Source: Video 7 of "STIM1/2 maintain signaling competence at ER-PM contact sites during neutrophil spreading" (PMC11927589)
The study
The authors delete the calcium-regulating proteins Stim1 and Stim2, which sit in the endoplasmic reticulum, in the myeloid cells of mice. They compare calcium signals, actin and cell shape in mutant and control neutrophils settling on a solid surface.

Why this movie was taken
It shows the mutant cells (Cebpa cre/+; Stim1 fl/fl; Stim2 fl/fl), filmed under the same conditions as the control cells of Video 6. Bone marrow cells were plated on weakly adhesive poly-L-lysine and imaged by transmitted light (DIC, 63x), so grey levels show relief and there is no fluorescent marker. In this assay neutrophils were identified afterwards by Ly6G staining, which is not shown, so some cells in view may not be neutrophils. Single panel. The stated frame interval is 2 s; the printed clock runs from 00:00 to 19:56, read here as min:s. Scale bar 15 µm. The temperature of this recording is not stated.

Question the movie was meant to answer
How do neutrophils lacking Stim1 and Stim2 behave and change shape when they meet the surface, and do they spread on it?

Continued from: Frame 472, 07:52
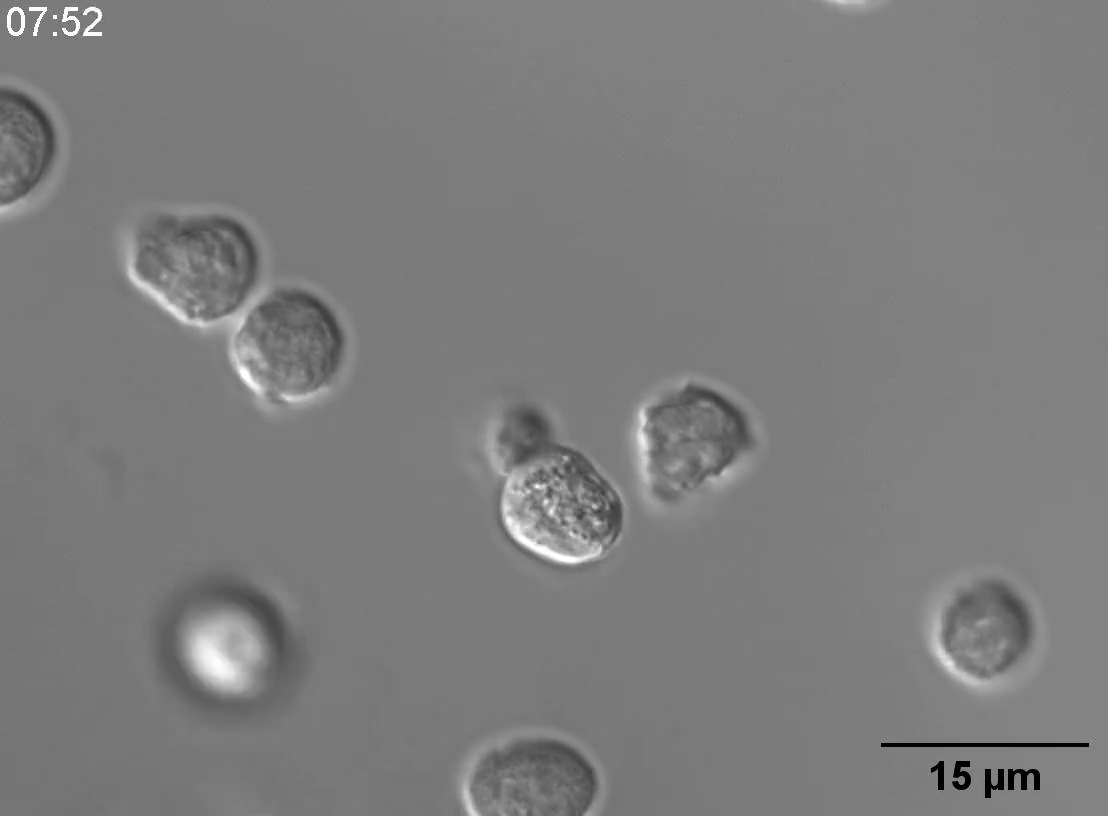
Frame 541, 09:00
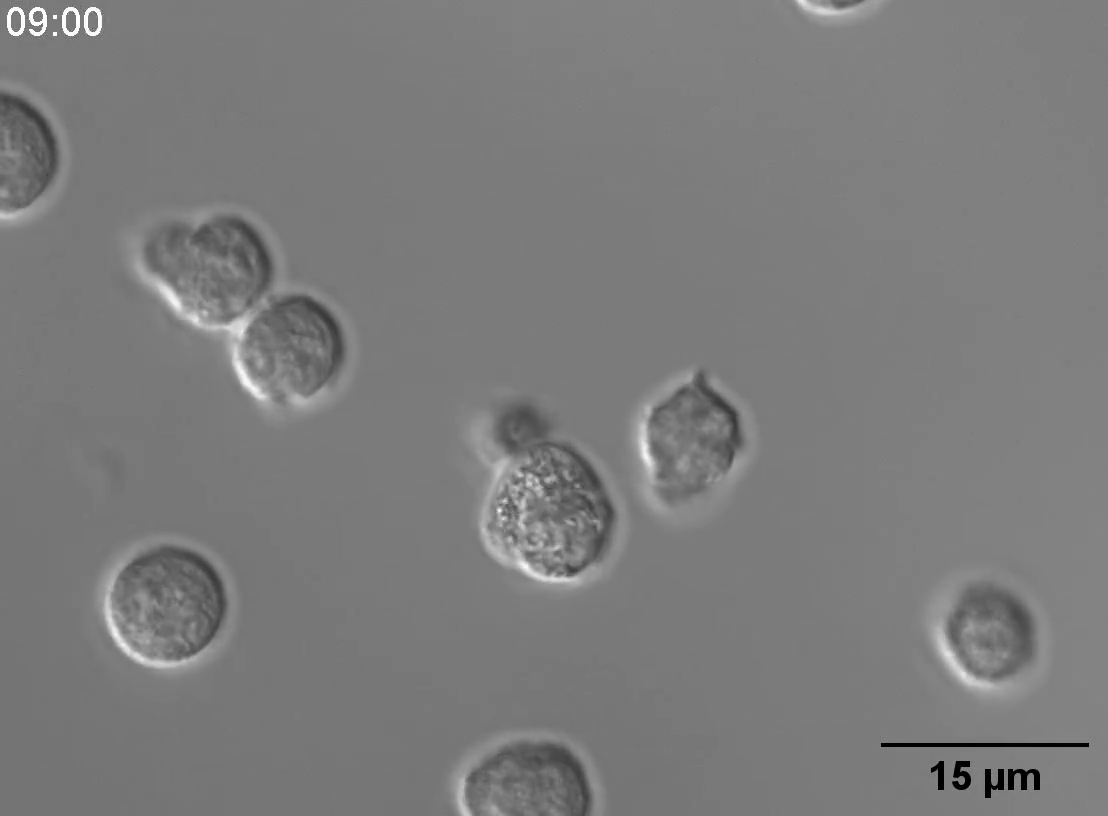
The mutant cells continue to reshape their surfaces without spreading. The newly sunken cell resolves from blur into a smooth disc by about 08:00 and stays put. It remains about 8.5 µm wide over the next minute, so capture again comes without flattening.

The granular cell, displaced by about a micrometre at most, resumes blebbing. A clear lobe swells toward the oval cell by about 08:10 beyond a straight boundary, and granules occupy that side by 08:30. A second lobe forms toward the small body by 08:48; granules fill it by 09:00 as a thin clear rim appears on another flank. Lobes that form and refill on different sides favour renewed blebbing over more rolling, though the earlier jump still looks passive.

In the first cell's neighbour, a cleft deepens between body and side lobe, probably by cortical contraction. The first cell forms small transient edge bumps, then smooths and largely loses its foot, staying about 8 µm wide. The oval cell withdraws one corner and raises a spike about 1 µm long, while a blurred lobe extends beneath its opposite end from about 08:00. That lobe lies below the plane of focus, so it probably reaches down toward the substrate. Local protrusion and contraction thus probably persist without Stim1/2, but none of this visibly enlarges a footprint.

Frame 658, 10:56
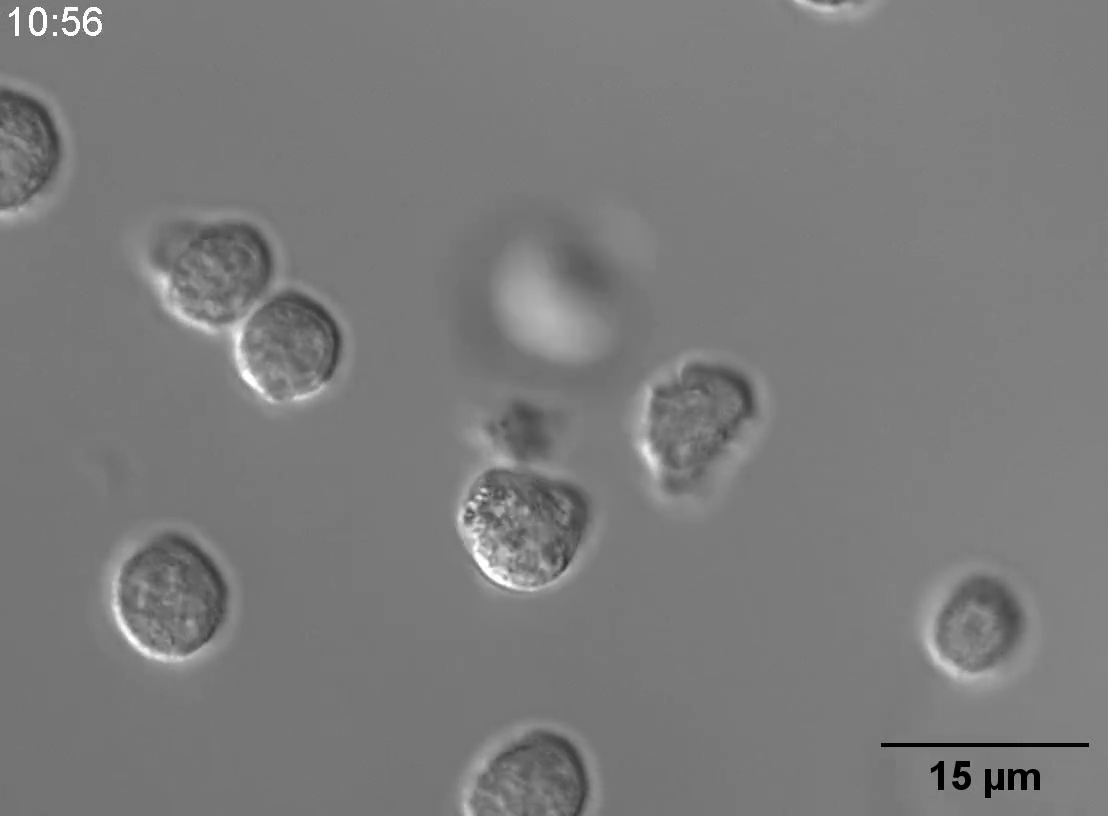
The granular cell goes through repeated, rapid blebbing, with lobes appearing on one flank after another. A sharp internal boundary sets off a lobe facing the oval cell at 09:40, a clear bulge lies on the flank opposite the small body at 09:58, and further lobes show at 10:18 and 10:38. By 10:56 the cell is compact again. Cortical pressure probably drives this, and the cell ends about 2 µm farther from the oval cell, perhaps through weak anchorage. The small body stays behind, again arguing that it is separate.

The oval cell elongates, then broadens by about 1 µm at one end into a notched, ruffled edge. Opposite it, the lobe that first appeared near 08:00 persists as a narrow tail below the plane of focus. This suggests local actin protrusion and perhaps early polarity despite Stim1/2 loss, but no thin lamella can be made out.

The neighbour's side lobe sinks or tilts out of focus rather than pinching off. The second cell shows a ring-like interior; a mouse neutrophil's ring-shaped nucleus would look like this, but so could defocus, since this low cell has been blurred since the plane was raised. After about ten minutes, the bodies of the first two cells are no wider. That makes a brief delay less likely, although their contact with the substrate is no longer in focus. Another cell is sinking.

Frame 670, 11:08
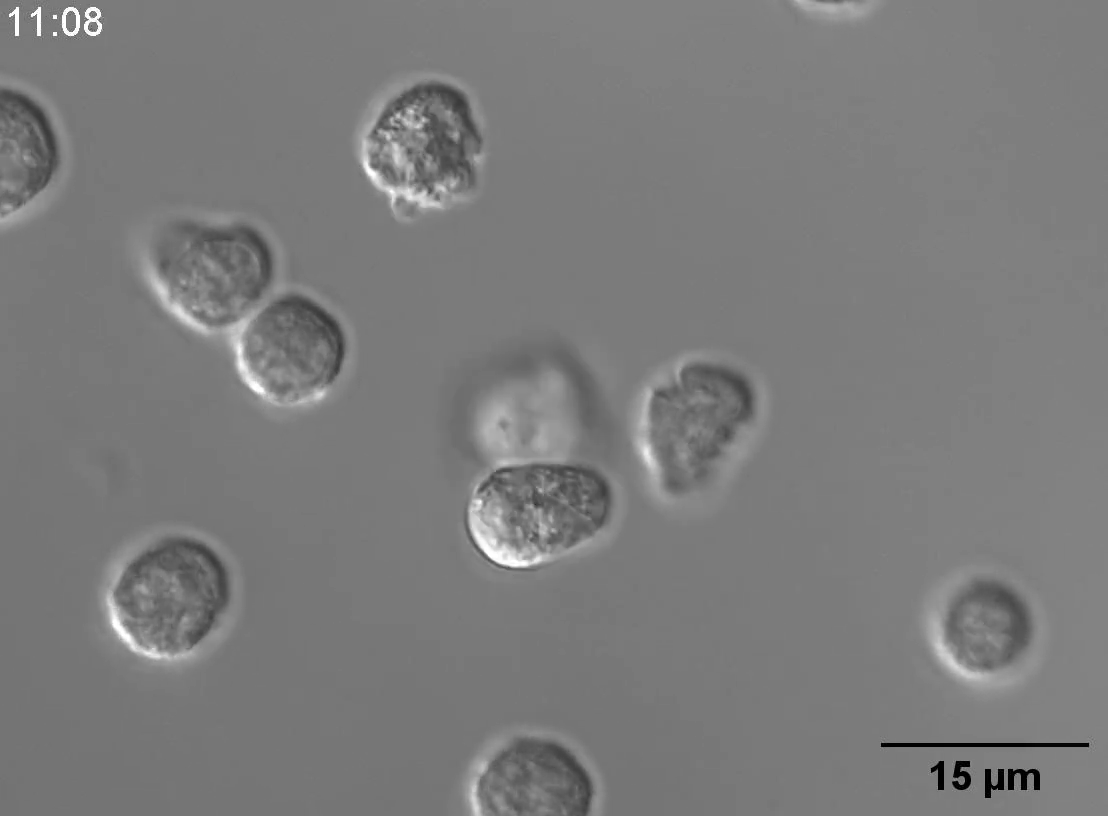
The granular cell blebs again on its weak attachment. A granule-free lobe swells toward the oval cell by 11:04, beyond an arc that still holds back the granules. By 11:08 granules have filled the lobe and the cell is about 10 by 7 µm, so cortical pressure probably moves cytoplasm into new membrane within seconds.

Two more cells arrive, carried by the flow in the same general direction. One drifts about 10 µm by 11:00, then is in focus and held by 11:04. It already has a rough surface and small rounded blebs, so these probably formed before or right at contact and need not be an adhesion response. The other sinks over the small body beside the granular cell and is still defocused.

The second cell's ring-like interior disappears between 11:00 and 11:04 as the arriving cell sweeps past, perhaps because it tilted, so the ring-nucleus reading stays tentative. The oval cell's notch sharpens, and the neighbour's side lobe broadens. No settled cell forms a flat lamella.

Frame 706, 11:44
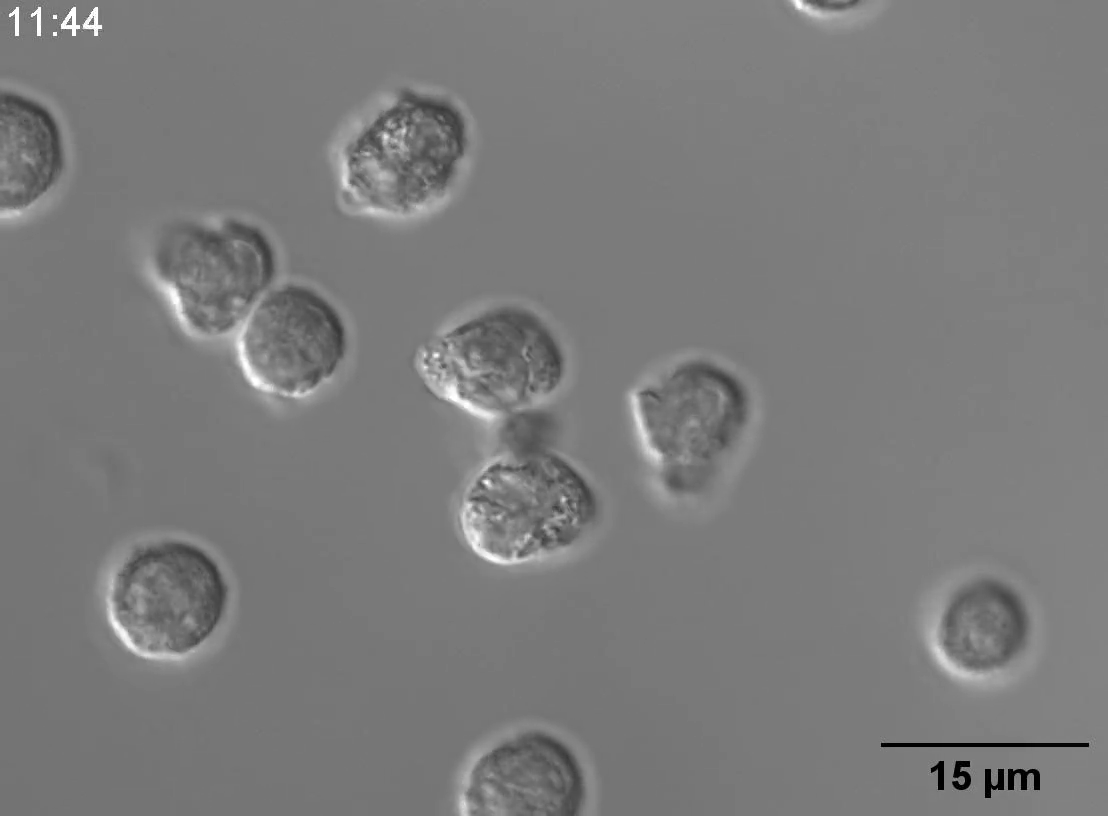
Blebbing now dominates the granule-rich cells, while the smoother cells still do not visibly spread. The cell that was sinking over the small body is in focus and held beside it by 11:16, already with a clear lobe beyond a curved boundary. It then bulges on the opposite flank by 11:28–11:32 and swells on the first side again at 11:40. That lobe fills within about 4 s, consistent with cortical pressure driving cytoplasm into detached membrane. The two cells' shared texture and behaviour suggest one cell type or state, still unconfirmed.

The granular cell is divided by an arc at 11:16 and stays elongated. Between 11:24 and 11:26 it swings about 2 µm toward the oval cell and turns, in one step that its neighbours do not share. This is faster than crawling, so it probably pivoted on a small attachment; granules then spread through it and it is compact by 11:44.

The rough cell that landed at 11:04 pushes out a pointed lobe by 11:28 and shifts about 1.5 µm, so its blebbing continues after contact. The oval cell's ragged body rounds up while its narrow tail remains, perhaps by contraction. The first cell's neighbour deepens its cleft. Contractility thus appears to persist despite Stim1/2 loss, without a flat lamella in view.

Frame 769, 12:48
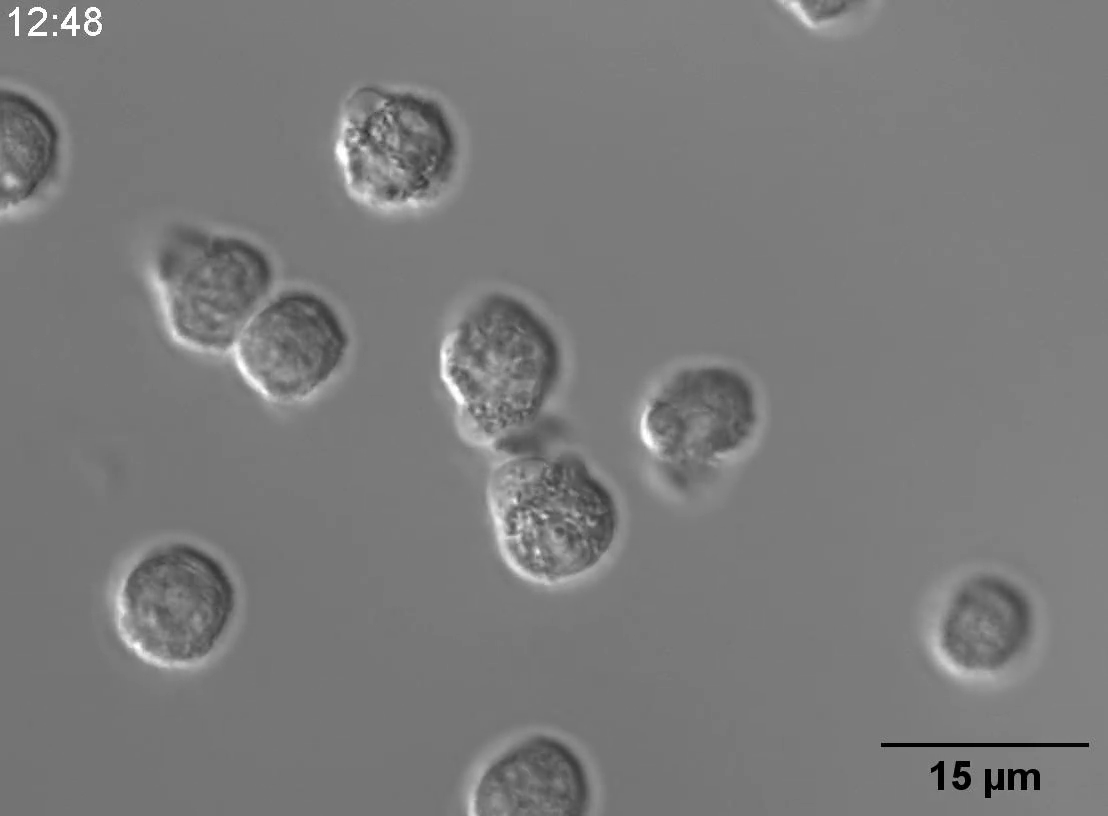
The granule-rich cells keep blebbing, and the force appears to move around the cell rather than settle into one front. Of the two flanking the small body, the one nearer the first cell retracts its pointed granular end by 11:56, pushes it out again by 12:16, then turns its long axis toward the small body by 12:38. There it bears a clear bleb about 2 µm wide, which granules are only beginning to enter at 12:48. Its partner narrows at the middle at 11:56, rounds up and raises a clear lobe by 12:48, having shifted about 2 µm, perhaps passively. The rough cell replaces its lower lobe with a smooth dome on another flank.

The oval cell develops a rounded flank lobe above its tail. The neighbour's cleft largely closes, so its earlier deepening was reversible, not the start of pinching off. The other mutant cells remain compact, the first two after about twelve minutes. Bleb-like shape change thus continues without Stim1/2, but produces no spreading.

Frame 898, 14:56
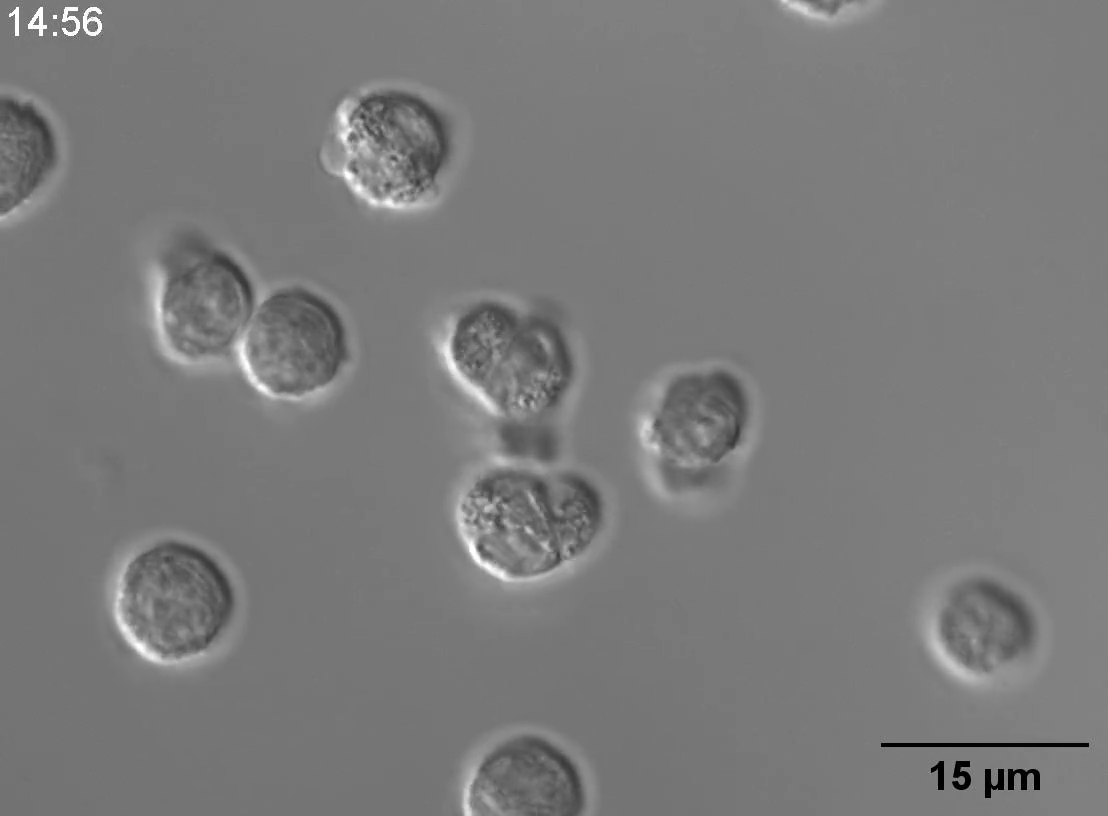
The two granule-rich cells keep blebbing without turning it into travel. The one nearer the first cell withdraws its granular end from the small body by 13:28. A broad, thin-walled lobe then swells from the flank facing the first cell at 13:38–13:46. A clear, round bleb about 2 µm wide follows on the small body's side at 13:52. The cell is compact at 14:14, swells a clear lobe on the flank facing away from the first cell at 14:36, and by 14:56 granules occupy that side and a cleft divides the cell. This fits cortical pressure pushing cytoplasm out wherever membrane attachment weakens, then a rebuilt cortex contracting.

Its partner shows a deep crease at 13:34, then swings about 2 µm toward the oval cell within a few seconds around 13:38. It makes the same move as at 11:26, as expected of a cell pivoting on one small attachment. It drifts back, raises a clear lobe toward the oval cell by 14:48, and a cleft lies at that lobe's base by 14:56. The creases therefore probably mark bleb necks rather than division.

The rough cell replaces its earlier dome with a bleb on another flank. The oval cell becomes more compact but keeps its tail, and the neighbour's side lobe recedes. The first cell stays about 7.5 µm wide after some fourteen minutes. Shape change therefore persists without visible spreading, though only the controls can attribute that to Stim1/2 loss.

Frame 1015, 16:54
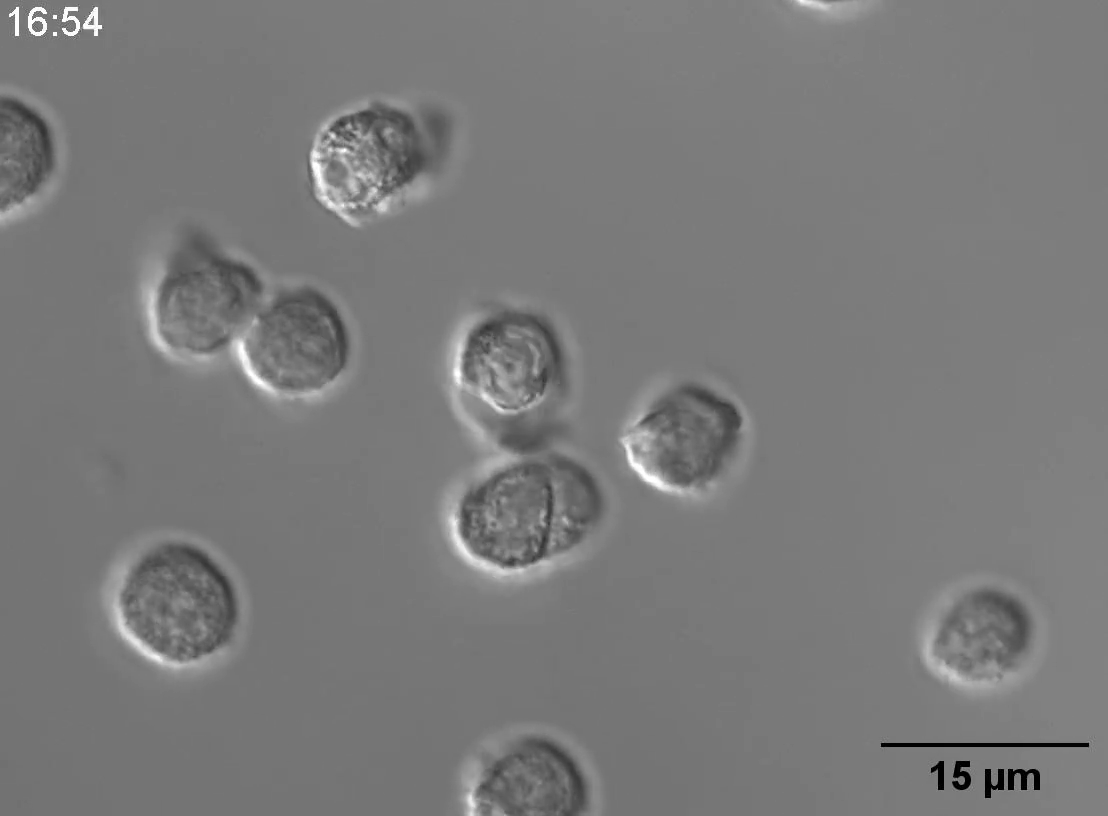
The granule-rich cells keep cycling through pressure-driven blebs. The one nearer the first cell loses its cleft, rounds up by 15:56 with a faint clear lobe toward the small body, and becomes many-lobed at 16:16. By 16:54 a compact, granule-packed core about 6–7 µm wide sits behind a sharp boundary, with a clear bleb about 3 µm deep reaching the small body. Its partner loses its crease, then swings about 2 µm toward the oval cell between 15:40 and 15:46, the third such pivot from nearly the same spot. It is divided by an arc near 16:00, refills, and ends with a new arc setting off a granule-poor lobe on the flank facing the oval cell. The arc probably marks the old cortex, still restraining granules.

The second cell, quiet for several minutes, becomes ragged along one edge from about 16:14 and broadens to about 8 µm by 16:54, probably by local actin protrusion. The rough cell replaces its bleb with a smooth lobe on the opposite flank and shifts about 2 µm the other way, perhaps through weak anchorage. The oval cell absorbs its tail and raises a point facing the granular cells, so its earlier polarity was not stable. After about sixteen minutes, the first cell is still about 7.5 µm wide, and no smooth cell shows a flat lamella at this focus.

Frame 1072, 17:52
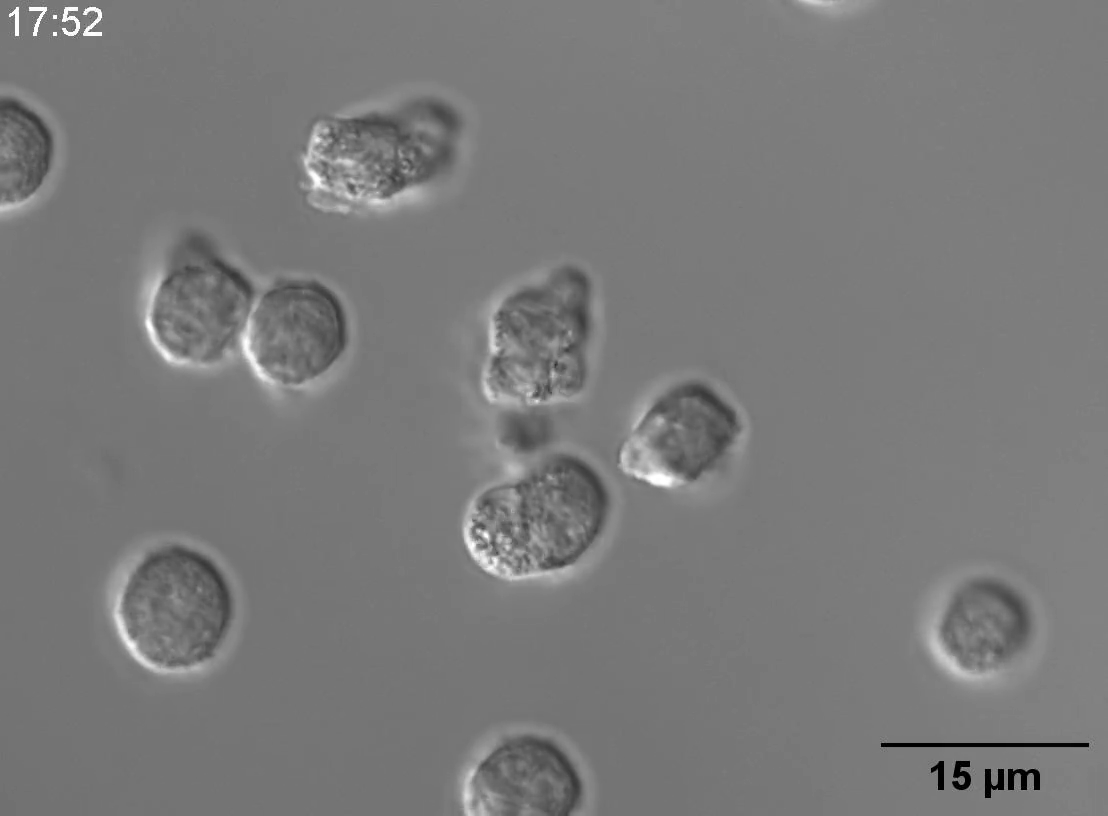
The granule-rich cells keep redirecting their blebs around the cortex, with no lasting front or spreading. The one nearer the first cell fills its bleb over the small body with granules by 17:04, while a clear lobe shows on another flank. It is compact by 17:32 and pushes out a faint, thin-rimmed bleb toward the small body at 17:42. By 17:52 it is angular, about 10 µm long, with a smooth knob at the opposite end. Its partner's arc fades as granules become evenly spread by 17:22, supporting the old-cortex reading. Between 17:42 and 17:52 a granule-packed lobe swells on the flank away from the oval cell, probably driven by cortical pressure.

The rough cell narrows as its smooth lobe enlarges and a thin, ragged fringe appears opposite. That resembles polarity, but may be transient. The oval cell's point broadens into a blunt, irregular end, perhaps by local actin protrusion.

The first cell and the large smooth cell stay round and unspread.

